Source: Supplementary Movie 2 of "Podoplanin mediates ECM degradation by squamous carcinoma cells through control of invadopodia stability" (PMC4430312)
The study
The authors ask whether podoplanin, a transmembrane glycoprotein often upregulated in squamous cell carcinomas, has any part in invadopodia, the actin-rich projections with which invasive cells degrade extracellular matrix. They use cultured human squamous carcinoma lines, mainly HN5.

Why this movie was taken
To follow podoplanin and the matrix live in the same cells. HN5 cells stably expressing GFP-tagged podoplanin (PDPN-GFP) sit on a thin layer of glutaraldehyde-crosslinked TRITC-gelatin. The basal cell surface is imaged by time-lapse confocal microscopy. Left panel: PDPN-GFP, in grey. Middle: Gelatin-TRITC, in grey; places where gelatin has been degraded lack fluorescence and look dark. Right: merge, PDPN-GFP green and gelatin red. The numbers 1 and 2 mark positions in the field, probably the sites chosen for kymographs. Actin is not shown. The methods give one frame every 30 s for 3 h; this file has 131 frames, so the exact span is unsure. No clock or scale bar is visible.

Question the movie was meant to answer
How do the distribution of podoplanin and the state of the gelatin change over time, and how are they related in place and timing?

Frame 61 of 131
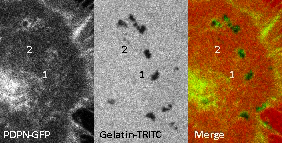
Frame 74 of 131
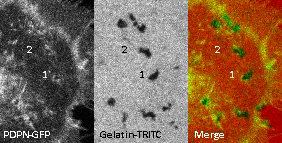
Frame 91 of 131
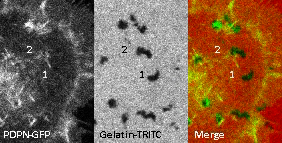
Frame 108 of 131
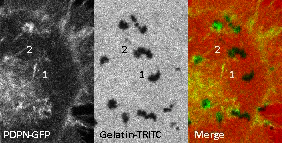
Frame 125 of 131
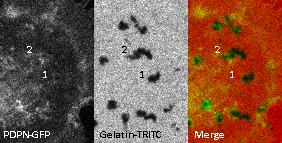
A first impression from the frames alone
Separate degradation sites grow the same way, away from the withdrawing margin. After the early drift has largely ended, the older ends of these holes stay put while new lobes are added mostly toward the far side: site 2 becomes an arch and then a far-side tail, and the pit inside the lower margin also lengthens that way. New pits open on the far side too, while the old chain and the pits close to the near margin nearly stop growing. Over the same period the near margin withdraws over the matrix in roughly this direction. The notes treat each shift locally. A shared direction suggests that invadopodia, with their podoplanin rings, keep a position within the cell and are carried over the gelatin as the cell moves, so elongated holes would be tracks. Biased initiation of new cores on the far flank could give the same shapes.

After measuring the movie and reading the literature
Some matrix-digesting spots crawl, leaving tracks behind
In one cancer cell, two of seven growing matrix-digesting spots crept about two micrometres inward and a third crept less than one, drawing their holes out into short tracks that began about when the nearby cell border pulled back.

The deciding tests are missing: no actin channel here, no non-withdrawing cell with labelled gelatin, no second cell. And one available test went against the general claim: over all seven growing holes there is no common direction (p = 0.34).

What remains is narrower. Invadopodia are usually pictured as spots that drill in place, and the source paper stresses that they often persist in one location. Holes in crosslinked gelatin do not refill, so each records where degradation has been. After registration, checked on pits not used for the fit, three of seven holes lengthen leftward, away from the near border, while their right ends never move: site 2 and the lower pit clearly, site 1 by only about 0.6 um. The other four stay more compact.

At site 2 and the lower pit the podoplanin ring travels about 2 um with the hole's front, gradually rather than in large jumps. That is seen. Whether the actin core slides, splits or is replaced in short hops is untested. Site 2's last tail, on a new heading and 9 px ahead of the tracked ring, may be a new or split core.

The border withdraws mostly in frames 50-78 and bare gelatin is truly exposed at lower right. In frames 58-78 it moves -9.2 px; the lower, site 2 and site 1 rings move -7.2, -5.9 and -3.2 px, the top ring moves down, and the left ring stays. This speaks against rigid carriage of cell-fixed invadopodia. But the left ring is the only static interior ring present during the main withdrawal; the bottom and far-left ones formed later. Other measurements against a causal link: site 1's front had already moved 1.7 px in frames 38-48; an early near-border pit grew toward the border; one late pit opened near the border; when the border came back about 6 px no ring followed, and site 2 kept growing.

Movies 1 and 3 cannot decide this. Movie 1's cores mostly share a drift; Movie 3 has no gelatin.

Fig 4c already displays site 2's arch and tail without comment, and Fig 4d kymograph 2 probably mixes growth with drift. S4 and S5 do not show this time-lapse. Nearest known: laterally moving invadopodia leaving worm-like gelatin tracks in TNFa-treated nasopharyngeal carcinoma, and motile adhesion rings in Src-transformed fibroblasts. So this is a new case of a known kind; the link to border withdrawal is only a lead.

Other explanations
1. Invadopodia fixed in the cell and carried with it (first reader). FOR: site 2 and low9 move 65-80% of the margin's step in frames 58-78; site 2's gap is 28 px at frames 58 and 98. AGAINST: the left ring moves 0.4 px in the same frames; site 1's gap falls (25 to 16 px by frame 98), low9's rises (12 to 22 by 130); no ring follows the 6-px return. Rigid form about 10%. A deforming cell would fit and merges with the favoured reading.

2. Serial birth or splitting of cores on the far flank. FOR: lobed outlines, elongated or double-looking rings at frames 64-82, site 2's tail on a new heading (x 35 to 30, frames 114-125) with the tracked ring left 9 px behind, new pits mostly far side. AGAINST: gradual fronts and ring peaks. Short hops cannot be excluded without actin. About 25% as the main mechanism; likely for the tail.

3. Stage drift or focus. Rejected: independent pits agree and trailing ends stay fixed. About 2%.

4. Undirected wandering that happens to agree in three holes. FOR: one cell, post-hoc choice, all-hole p = 0.34, other headings before frame 55 and in the tail. AGAINST: onset near the withdrawal, three-hole p = 0.03. About 30%.

5. Interior favours initiation and border does not. Compatible with far-side pits (one late pit near the margin is an exception); not separable.

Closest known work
NEAREST: PMC10108171 (opened): nasopharyngeal carcinoma invadopodia under TNFa, and with LMP1 plus TNFa, move laterally and leave worm-like or branched gelatin tracks (TNFa 8.5 +/- 2.9 um, controls 0.54 um), some splitting. Same: a moving degradation site draws a track. Differs: stimulated cells, no podoplanin ring, no withdrawing margin in the passages read. LEFT AS NEW: shorter tracks (about 2 um) in unstimulated squamous carcinoma cells with the podoplanin ring seen moving, and a possible timing link to border withdrawal.
PMC5773524 (opened): invadosome cores and paxillin rings are motile in NIH-Src cells; liprin-a1 loss cuts motility and degradation. Same: ring and core motility matter for degradation. Differs: rosettes in fibroblasts, no direction relative to the edge.
PMC10006204 (opened): less migration during degradation; different result.
PMC4103095 (opened): automated tracking; no directional result in passages read.
PMC8130409 (review, opened): calls invadosome dynamics poorly understood.
PMC5765046 (abstract only): rosette fission, a precedent for rival 2.

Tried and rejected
Common growth direction for all 7 holes: not found, p = 0.34. Stage drift and threshold dependence as causes of elongation. A single array-wide translation. Interior-texture cross-correlation: shifts hit the search limit, unusable. Half-maximum flank of the interior patch: inconsistent between row bands. Per-row edge finder fails in some early frames, and a check's site 1 edge at frame 50 is wrong; not relied on. Top-right margin estimates jump; not used. Movies 1 and 3 as replicates: no gelatin. Figure frame-matching: figure files are not in the sandbox.

